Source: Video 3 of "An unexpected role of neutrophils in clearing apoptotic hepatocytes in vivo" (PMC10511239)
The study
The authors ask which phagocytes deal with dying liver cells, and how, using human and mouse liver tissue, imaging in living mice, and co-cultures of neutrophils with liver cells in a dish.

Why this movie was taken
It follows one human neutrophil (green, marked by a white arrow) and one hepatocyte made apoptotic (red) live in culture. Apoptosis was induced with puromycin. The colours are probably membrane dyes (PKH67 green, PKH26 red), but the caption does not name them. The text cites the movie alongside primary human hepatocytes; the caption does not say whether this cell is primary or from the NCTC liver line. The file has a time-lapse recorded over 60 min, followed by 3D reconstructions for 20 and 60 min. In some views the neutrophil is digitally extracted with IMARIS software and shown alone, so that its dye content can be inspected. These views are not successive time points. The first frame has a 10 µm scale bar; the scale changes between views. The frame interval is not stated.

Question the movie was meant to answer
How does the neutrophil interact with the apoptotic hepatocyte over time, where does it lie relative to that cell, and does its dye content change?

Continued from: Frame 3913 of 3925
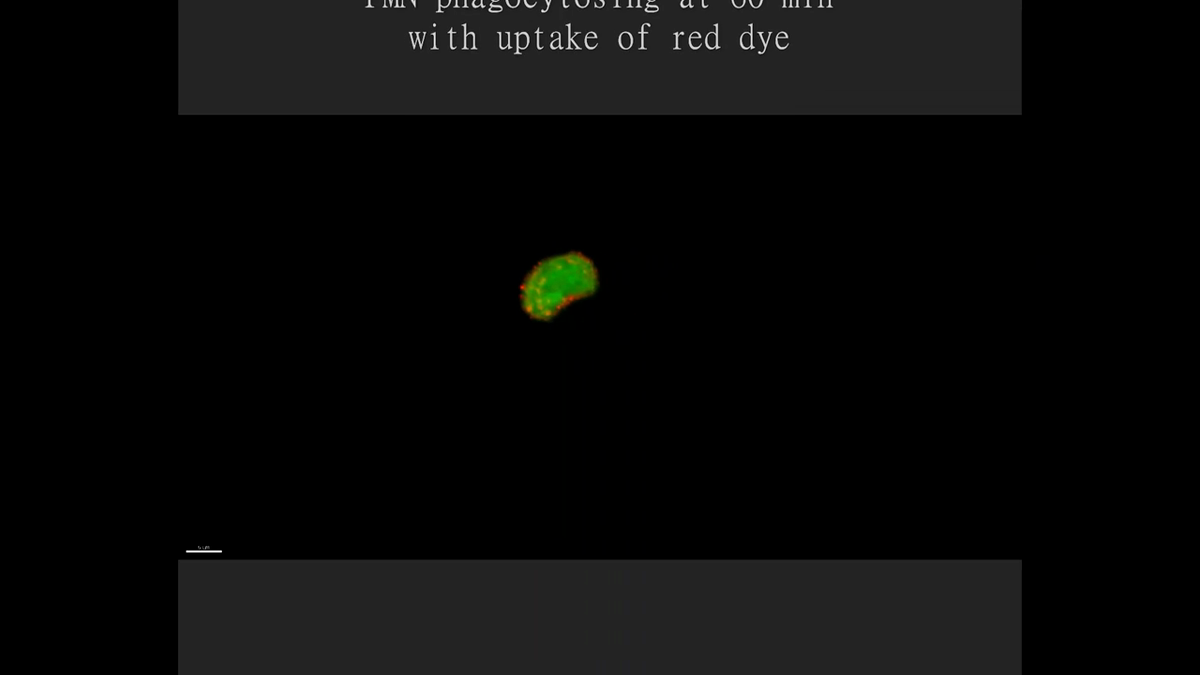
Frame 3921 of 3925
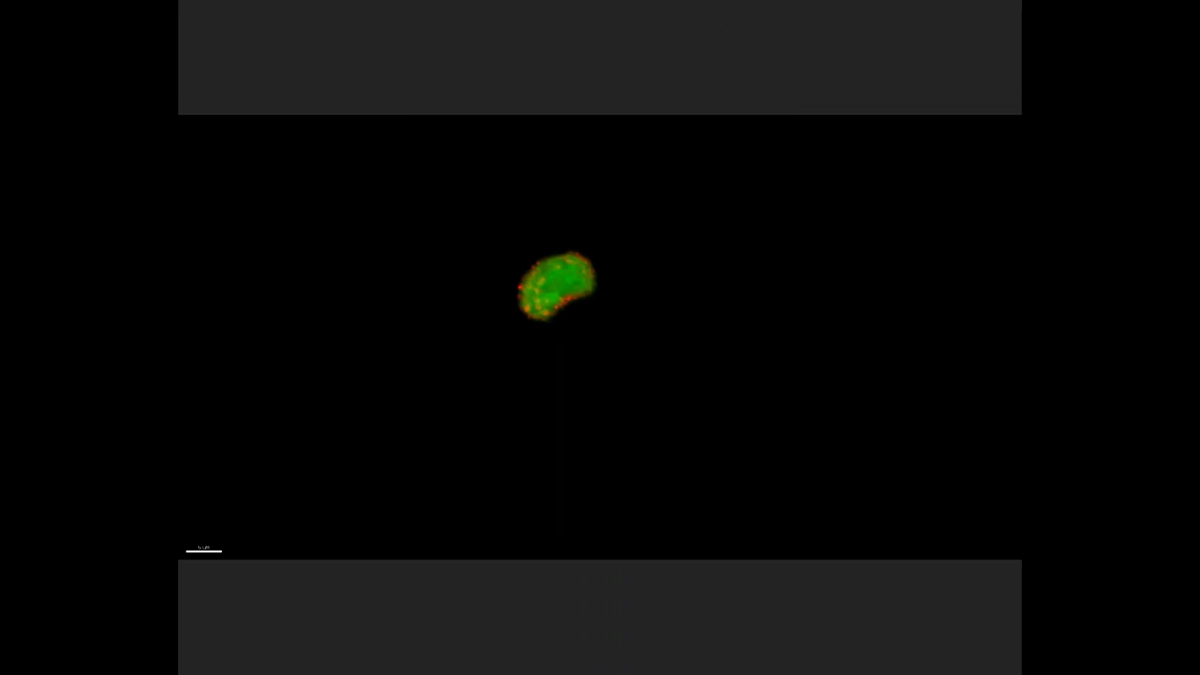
The inner neutrophil again shows no biological change: this is the same 60 min cut-out, and its slight sideways shift and narrowing come from the turning view. Hepatocyte dye keeps its arrangement, with a line of specks along the outline and indentation, further rows inside the convex end, and a core that carries mainly the neutrophil's own dye. The protruding speck also stays put, so my reading that some of this material lies at the surface stands, without being strengthened.

The movie therefore closes on the state it reached by 60 min: a neutrophil embedded in an apoptotic hepatocyte, with hepatocyte dye around its periphery. That dye was not detectable in the 20 min cut-out, but the cut-outs do not look made alike, so mechanical entry before transfer of material is plausible rather than shown. Hepatocyte membrane left on the cut edge explains the pattern most simply; nibbled membrane or small vesicles remain possible. The fate of the hepatocyte after 60 min is also open.

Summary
Apoptotic cells generally display signals that phagocytes recognise. A hepatocyte spanning about 40 µm is far too large for a neutrophil of about 10 µm to swallow whole, and here a neutrophil appears to enter it instead. During the 60 min time-lapse, the marked neutrophil first reaches from the hepatocyte's margin into its outline, rounds up, separates from other neutrophils at the margin, moves 4–5 µm further in, then pushes out a second lobe and ends bean-shaped. Actomyosin contraction and protrusion probably drive this, though nothing here reports them. At 20 min the compact central neutrophil, very probably the marked one, lies in what may be an open pocket, and its cut-out shows no detectable hepatocyte dye. By 60 min the inner neutrophil is dimmer and embedded near one face, with hepatocyte dye on both sides edge-on, while two neighbours stay largely outside. The 60 min cut-out carries hepatocyte-dye specks in a hollow sleeve around its periphery. The imaged part of the hepatocyte is not visibly broken up; its fate afterwards is unknown.

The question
The movie answers partly. Position is best supported: the neutrophil moves inside the hepatocyte's outline during the time-lapse (frames 1–313) and lies within its depth at 60 min (2505–2833). However, a sealed enclosure is unproven, and its distance from the hepatocyte's flat face, about 4–5 µm, is much the same at 20 and 60 min. Hepatocyte dye goes from undetectable in the 20 min cut-out (2105) to clear specks at 60 min (3033–3921). The authors call this phagocytosis with uptake. The evidence for that is weak: the 60 min cut-out covers nearly twice the area of the neutrophil's own signal before extraction, and its hepatocyte dye forms stacked outlines around a nearly empty core, as hepatocyte membrane kept at the cut edge would. Nibbled membrane remains possible. The 20 min cut-out lacks hepatocyte dye even where it touches the hepatocyte, so the two may not have been made alike. Shape and tilt do link the 60 min cut-out to the inner cell.

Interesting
1. Several neutrophils contact the hepatocyte, but only one clearly becomes embedded (2505–2833). Entry may need a permissive site or a primed neutrophil. The difference is fairly secure, its cause a guess. Track many pairs while labelling exposed phosphatidylserine and neutrophil activation markers.

2. Embedding appears before detectable hepatocyte dye (2105, then 3033). Mechanical invasion and feeding may be separable steps. I am unsure, since the cut-outs probably differ in how they were made. Take optical sections at short intervals with a pH-sensitive hepatocyte label and a closed-phagosome marker, then block actin polymerisation or myosin II separately.

3. The neutrophil becomes bean-shaped late in the time-lapse (1–313), and its cut-out keeps that shape (3033–3921). It may still be extending into the hepatocyte after it has rounded up, or be moulded by it. The shape is fairly secure because it appears before extraction; the hepatocyte dye along its surface is not. Re-segment using a cytosolic neutrophil label, and use electron microscopy to see whether membranes are apposed, nibbled or internalised.

